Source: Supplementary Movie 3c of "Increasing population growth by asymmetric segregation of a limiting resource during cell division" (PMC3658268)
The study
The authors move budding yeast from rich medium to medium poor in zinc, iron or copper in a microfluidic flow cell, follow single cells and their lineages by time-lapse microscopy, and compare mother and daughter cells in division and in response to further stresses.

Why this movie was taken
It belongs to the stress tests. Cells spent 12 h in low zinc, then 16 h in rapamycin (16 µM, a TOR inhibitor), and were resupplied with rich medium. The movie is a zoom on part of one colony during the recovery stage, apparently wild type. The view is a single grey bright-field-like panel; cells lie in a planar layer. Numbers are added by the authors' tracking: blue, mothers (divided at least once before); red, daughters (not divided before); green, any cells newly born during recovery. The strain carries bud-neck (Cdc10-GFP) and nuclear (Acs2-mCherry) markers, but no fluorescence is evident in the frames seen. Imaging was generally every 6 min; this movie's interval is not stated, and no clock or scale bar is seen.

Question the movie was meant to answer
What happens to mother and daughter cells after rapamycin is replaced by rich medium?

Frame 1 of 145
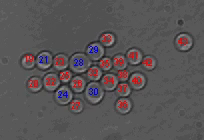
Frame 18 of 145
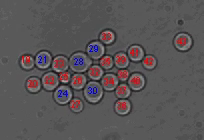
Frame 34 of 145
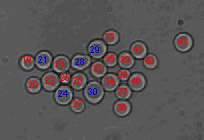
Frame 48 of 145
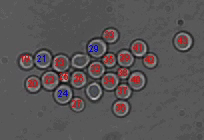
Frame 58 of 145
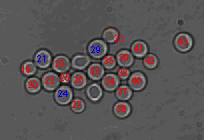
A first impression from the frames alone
Mothers collapse roughly in order of starting size, and the smallest-looking mother survives. Seen: 28, the largest, fails first, followed by 30, 29 and 24. Mother 21, among the smallest, stays intact and later carries newborn 44. Inference: failure may depend on a quantity that scales with size, such as wall tension (which rises with radius at a given turgor), vacuole volume or replicative age, rather than on mother status itself. Large daughters outlived 24, so size alone is not enough. Five cells could also fall into this order by chance.

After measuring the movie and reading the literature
Biggest yeast cells burst after rapamycin is removed
In one colony, all seven yeast cells clearly seen to burst after rapamycin was washed out came from the larger half at the start, including three 'daughters' the labels never marked as dead, but size cannot be told apart from being a mother here.

The tests that would settle this, more colonies, bud-scar counts and sorbitol, cannot be run on these files. The size result also weakens (LR 2.55, not significant) if two small, undecided cells, 38 and 42, are both counted as dead.

After 12 h in low zinc and 16 h in rapamycin, the colony is fed again, and some cells suddenly shrink to ghosts. The first reader noted that mothers fail roughly in order of size.

That is nearly right. Mothers 28, 30, 29 and 24 collapse at frames 34, 45, 59 and 68; 21 survives and carries a newborn. Starting radii are 9.9, 9.5, 8.3, 8.6 and 8.1 pixels, so 24 and 29 swap places. Five cells are too few: two-sided p = 0.083.

More telling, three red cells, 34, 41 and 40, also collapse, at frames 101, 120 and 138, while their numbers stay on. The movie's marking of death by vanishing numbers hides them. Of the 22 measured cells, 7 of the 11 largest clearly collapse and 0 of the 11 smallest (p = 0.004). With these seven events, size predicts death beyond mother label (within-class permutation p = 0.0025), whichever one is dropped.

Evidence runs the other way too. The first four deaths are all mothers. In the size range that both classes share, two of three mothers burst by frame 68, and two of four daughters only after frame 100 (p = 0.2). The mother effect given size is unresolved, with a hazard ratio anywhere from 0.11 to 9. So size and motherhood cannot be separated here.

The proposed wall-tension cause is untested, and its simplest form fails. Daughters 23 and 39 grow as large as 28 and 30 were at collapse and live, while 34 and 41 burst at middling or small rank. Early swelling does not differ (p = 0.71). Vacuole share, which mothers keep (Fig 4A), age and division state could all travel with size; cell 34 carries a bud neck in Fig 7D.

The paper reports that mothers implode and daughters recover, and plots losses in both classes. It shows mothers are larger but I found no test of size against rapamycin death. Fig 7D is this same colony, so nothing here is a repeat, and no other movie shows rapamycin recovery.

Bursting of oversized yeast is known from ageing polyploid strains (PMC5883977). What remains new is small: a hint, in one colony, that size may account for part of a published mother/daughter difference. The four fields behind Fig 7C, about 100 cells, could test it.

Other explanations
(1) Mother status or division history, with size a proxy, as the authors argue: 4 of 5 mothers against 3 of 17 daughters burst, and the first four deaths are mothers; mothers are the larger class (Fig 3A). Against: in daughters too the larger ones burst (p = 0.046). The two overlap too little to separate; about 35%. (2) Vacuole share: mothers keep most of the vacuole in low zinc (Fig 4A); the vacuole was not measured in this movie. Can underlie (1) or the size effect. (3) Cell-cycle state: 34 carries a bud-neck signal to small cell 38 in Fig 7D. Against: no neck is seen on 28, 29 or 30 at 5 h, and dropping 34 keeps the result (LR 9.2). About 15%, can overlap. (4) Chance or miscounted deaths: one colony, seven clear events, two undecided cells; about 15%. (5) Focus or label artefact for the collapses: unlikely; shrinkage is sudden, debris is seen at 29 and 41, and the legend of Fig 7D reports loss of the nuclear marker in the three arrowed mothers.

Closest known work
Nearest: PMC5883977 (opened at search words): ageing haploid to tetraploid yeast reach a size at which they stop budding and a larger one at which they burst, with wall tension discussed. Same: large cells burst. Left as new: only the setting (regrowth after rapamycin in zinc-starved cells) and the question whether size explains a mother/daughter difference in lysis. PMC5132237 (opened): larger size increase with age goes with shorter lifespan; no drug recovery. PMC6763471 (opened): wall model in which wall strain rises with radius; mechanism only. PMC8703914 (opened, no size match): diploids lacking WSC1 die from loss of wall integrity, rescued by osmotic support (abstract). PMC3658268 is the source. Nine searches found no direct match for size and lysis after rapamycin.

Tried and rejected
Two ring-fit trackers failed (a check gave no output, a check drifted) and were not used. Fixed-radius threshold: rejected. Early swelling as predictor: medians 2.7% in bursters and 3.0% in survivors, p = 0.71. 'Mother status adds nothing': withdrawn, interval 0.11 to 9.0. 'Robust to ambiguous cells': narrowed, because counting both 38 and 42 as dead removes significance. Frame differences show no identical consecutive frames.

